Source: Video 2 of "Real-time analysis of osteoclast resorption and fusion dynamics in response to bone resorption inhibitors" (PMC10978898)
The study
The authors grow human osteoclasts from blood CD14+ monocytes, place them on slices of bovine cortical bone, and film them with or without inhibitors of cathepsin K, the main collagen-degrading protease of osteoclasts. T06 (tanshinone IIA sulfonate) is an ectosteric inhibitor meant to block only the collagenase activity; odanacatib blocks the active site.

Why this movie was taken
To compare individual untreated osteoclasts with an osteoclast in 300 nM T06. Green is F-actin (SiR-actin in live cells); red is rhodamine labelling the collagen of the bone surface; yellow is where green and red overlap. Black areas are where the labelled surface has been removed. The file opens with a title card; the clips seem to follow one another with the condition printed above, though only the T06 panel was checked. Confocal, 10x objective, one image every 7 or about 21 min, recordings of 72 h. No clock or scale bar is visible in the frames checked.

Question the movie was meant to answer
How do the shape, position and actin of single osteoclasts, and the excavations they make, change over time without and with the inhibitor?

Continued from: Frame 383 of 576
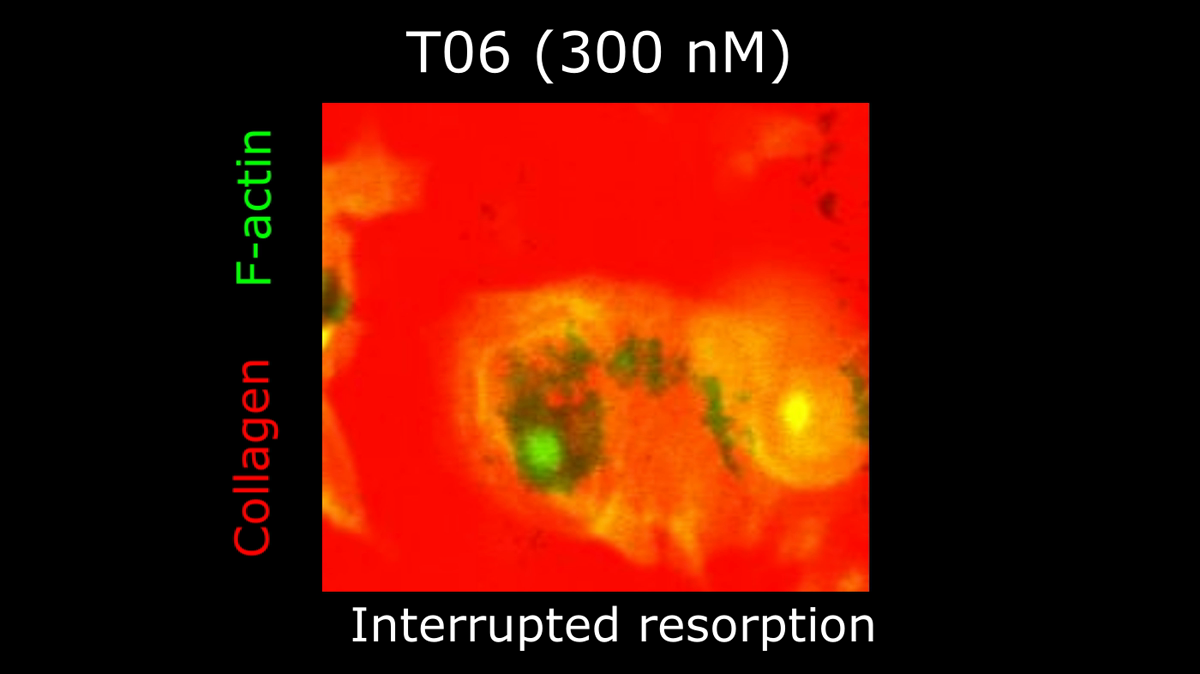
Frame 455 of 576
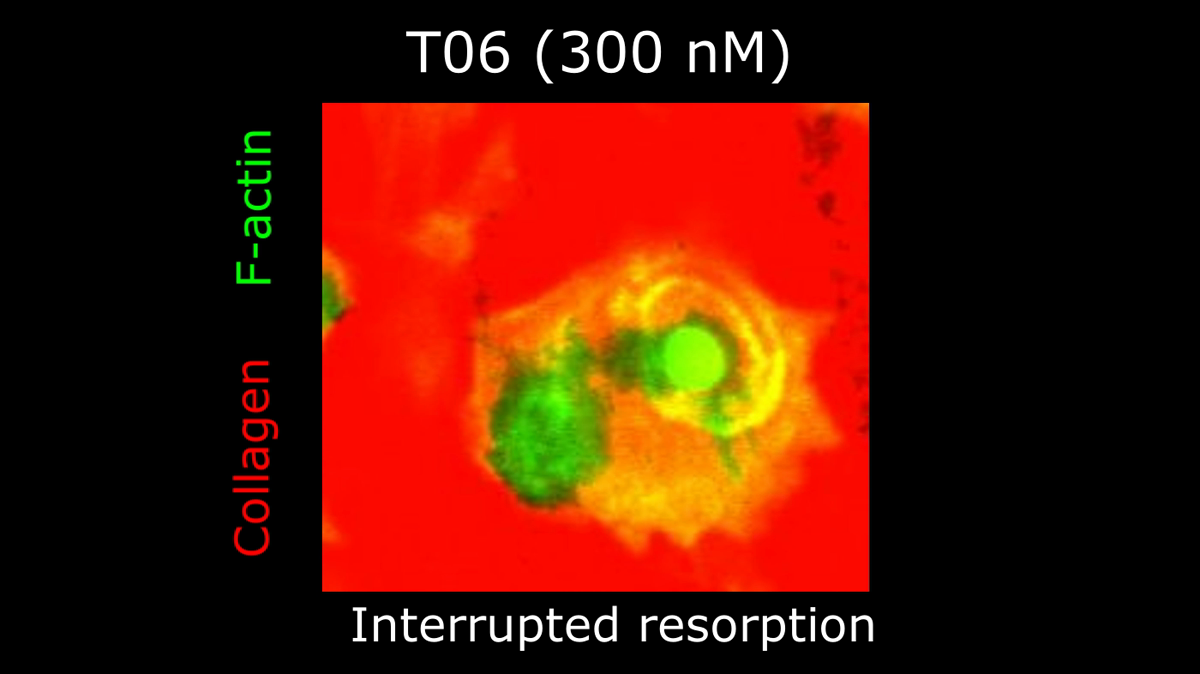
The T06-treated osteoclast now interrupts resorption at one site and restarts at another without leaving its place. In the first pit, the actin focus grows into a dense disc as the labelled islands vanish and the pit rounds out and all but stops widening. The disc then opens into a ring, fragments and gives way to diffuse actin, some 13 h after the focus first formed, probably because the local ruffled border and its seal disassembled. The cell briefly draws back from one end of the pit, baring it, then covers it again. About two hours after the disc fails, a small focus appears near the opposite streak, enlarges and becomes surrounded by fresh collagen loss, while the first pit hardly changes. Concentric actin arcs had already shifted from the first flank to the second, suggesting that the seal is rebuilt before the new actin core. Undigested collagen could have destabilised the first seal, but the movie does not show it.

The rounded neighbour leaves the streak flank, arguing against fusion. A similar actin-rich cell briefly overlaps the pit and moves outward, where a dark patch appears but largely recovers its rhodamine signal. That patch is therefore not secure evidence of excavation, unlike the persistent clearings beneath the osteoclast.

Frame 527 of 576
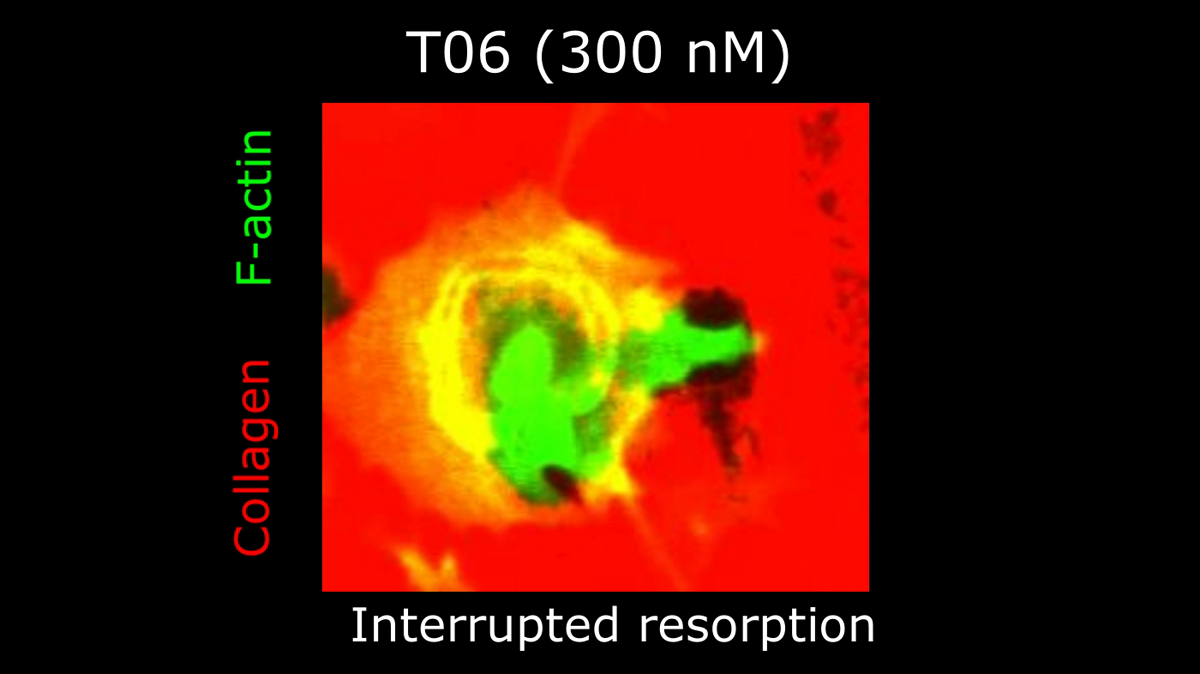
The T06-treated osteoclast now interrupts its second site as well and returns to the first. The actin disc at the second site first enlarges as the surrounding clearing grows, while the cell draws back from part of the first pit and exposes bare bone. The second clearing stops widening about five hours before its disc collapses, so lateral collagen removal stalls while the actin core still stands; whether it deepened meanwhile cannot be seen. A small actin ring appears inside the old pit during this stall, so the two foci briefly coexist.

The cell next swings quickly toward the first pit, spreading over labelled collagen beyond it. Concentric actin arcs form around the revived focus, and the pit extends along one flank into collagen that was still labelled when actin returned, adding roughly a quarter to its area. This is renewed resorption and not simple reoccupation. At the second site, actin narrows into a tail with empty cavity on both sides, probably a retracting attachment under tension.

Podosomes thus seem able to reassemble over already excavated bone. Undigested collagen might drive the switching, but this single cell cannot show that T06 caused it.

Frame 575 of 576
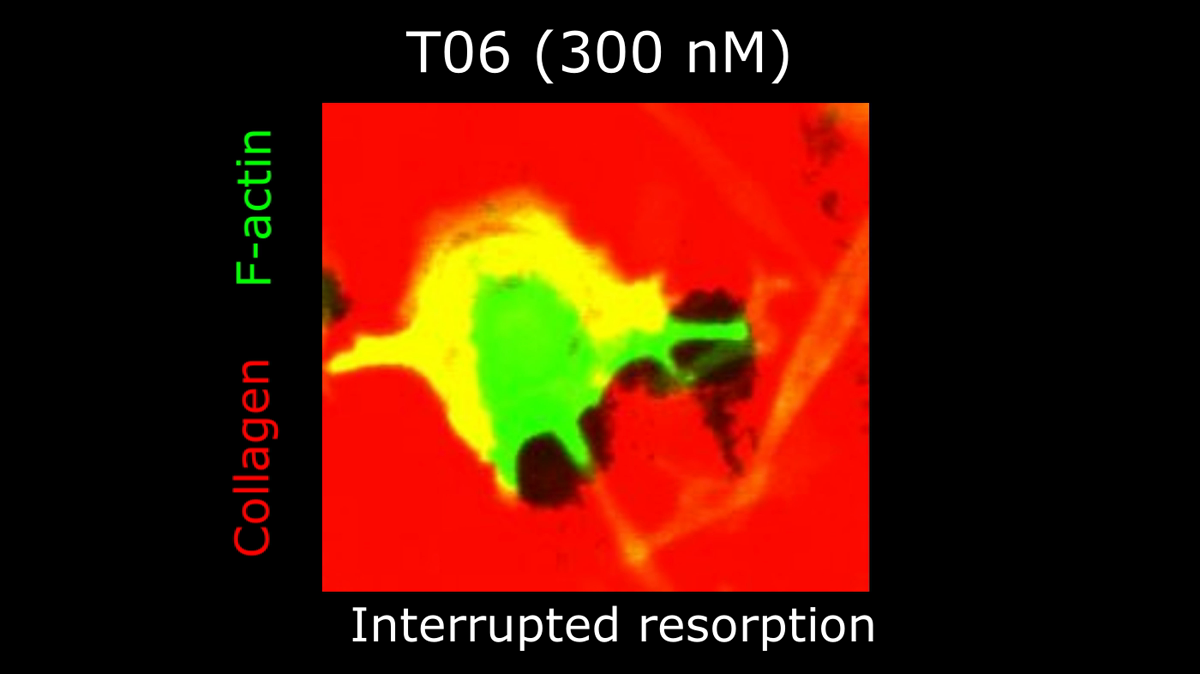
The T06-treated osteoclast goes on resorbing at its revived first site while it contracts, then begins to leave part of it. The pit keeps lengthening on one side into labelled collagen, gaining about another fifth in area, most of it early in this stretch. Meanwhile the thin sheet over labelled collagen draws in to a pointed tail, the concentric actin arcs merge into a dense band, and F-actin fills most of the pit. Collagen removal and compaction of the cell therefore run together. Growth on one side only is closer to a short, slow trench than to a new round pit, though I am guessing at the mode. The cell then pulls back from the pit's lower end and the flank between the sites, exposing a bare cavity and a scalloped cleared strip that had been excavated earlier. A broad lobe meanwhile re-extends over the collagen beyond.

At the second site, the tail thins to a taut strand still anchored at the far rim, with no enlargement of the cavity. Faint, elongated neighbours pass without leaving lasting collagen loss.

The clip therefore ends with linked, irregular excavations from repeated stopping and restarting, unlike the control trench. The bared cavities keep some rhodamine signal where the control trench keeps none, but the untreated pit kept some too, and one cell cannot show that T06 is the cause.

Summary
Osteoclasts seal onto bone with F-actin, dissolve mineral with acid and cut the exposed collagen with cathepsin K. No clock is shown, but each clip holds 205 distinct images, which at one per 21 min makes 72 h, or about 16 min per frame.

One untreated cell began clearing collagen about 3 h in and was moving sideways by frame 117 (20 h). It turned by 189, then extended a hooked trench to the end of its clip (308), its actin-rich body over labelled collagen and its concave rear over cleared bone. The other stayed compact until about 117, bared a small pit by about 134 and probably a fainter second patch by 261; neither clearly grew afterward.

The T06-treated cell began spread over almost intact collagen (311) and cleared ragged patches by 383. Its first actin disc dispersed before a second site became active (428-455). Actin then returned to the first site as the second collapsed (about 494-506), and that pit grew by about half, on one side only, before the cell partly withdrew (575).

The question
The movie answers this partly. It shows clearly how these three cells behaved. Without inhibitor, one polarised cell moved with an advancing border of collagen loss (117-308), while another made a small pit and relocated (117-261). In 300 nM T06, a broad cell stayed largely in place while actin foci formed, dispersed and re-formed; collagen loss was patchy at first, paused at one site and later resumed there (383-575). Persistent clearings show that T06 did not abolish collagen removal. In the paper's 500 nM T06 clips, one cell makes several pits and another stays at a single excavation, so staying and restarting recur.

It does not show that T06 caused the switching: there is one treated cell, selected clips and no view before treatment. Acid secretion, undigested collagen and excavation depth were not measured, and no odanacatib clip appears. Rhodamine dimming under other cells often reversed, so only losses that outlast the cell count as excavation.

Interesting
1. Under T06, the second clearing stopped widening about 5 h before its actin disc collapsed (486-505), and a new actin ring formed in the old pit meanwhile. Stalled collagen removal may precede failure of the seal, and one cell may run competing sites that share a limited podosome pool. I am confident of the stall and overlap, not of the cause; deepening was invisible. Higher-resolution imaging of actin and vinculin with an acid sensor and depth would test this.

2. Early T06 clearing enclosed islands of labelled collagen that later vanished (by 383, then by 455). Collagen may resist digestion unevenly, or the seal may shift across it. The pattern is clear, the cause uncertain. Mapping the bone's collagen and mineral beforehand, across T06 doses, could separate these.

3. Retreating cells kept actin strands on cavity rims: the control's arms (307) and the treated cell's taut tail (575). Rims may be strong adhesion sites that steer or delay departure. I am fairly sure of the attachments; steering is a guess. Laser-cutting strands and tracking recoil and direction, or using bone with artificial grooves, would test it.

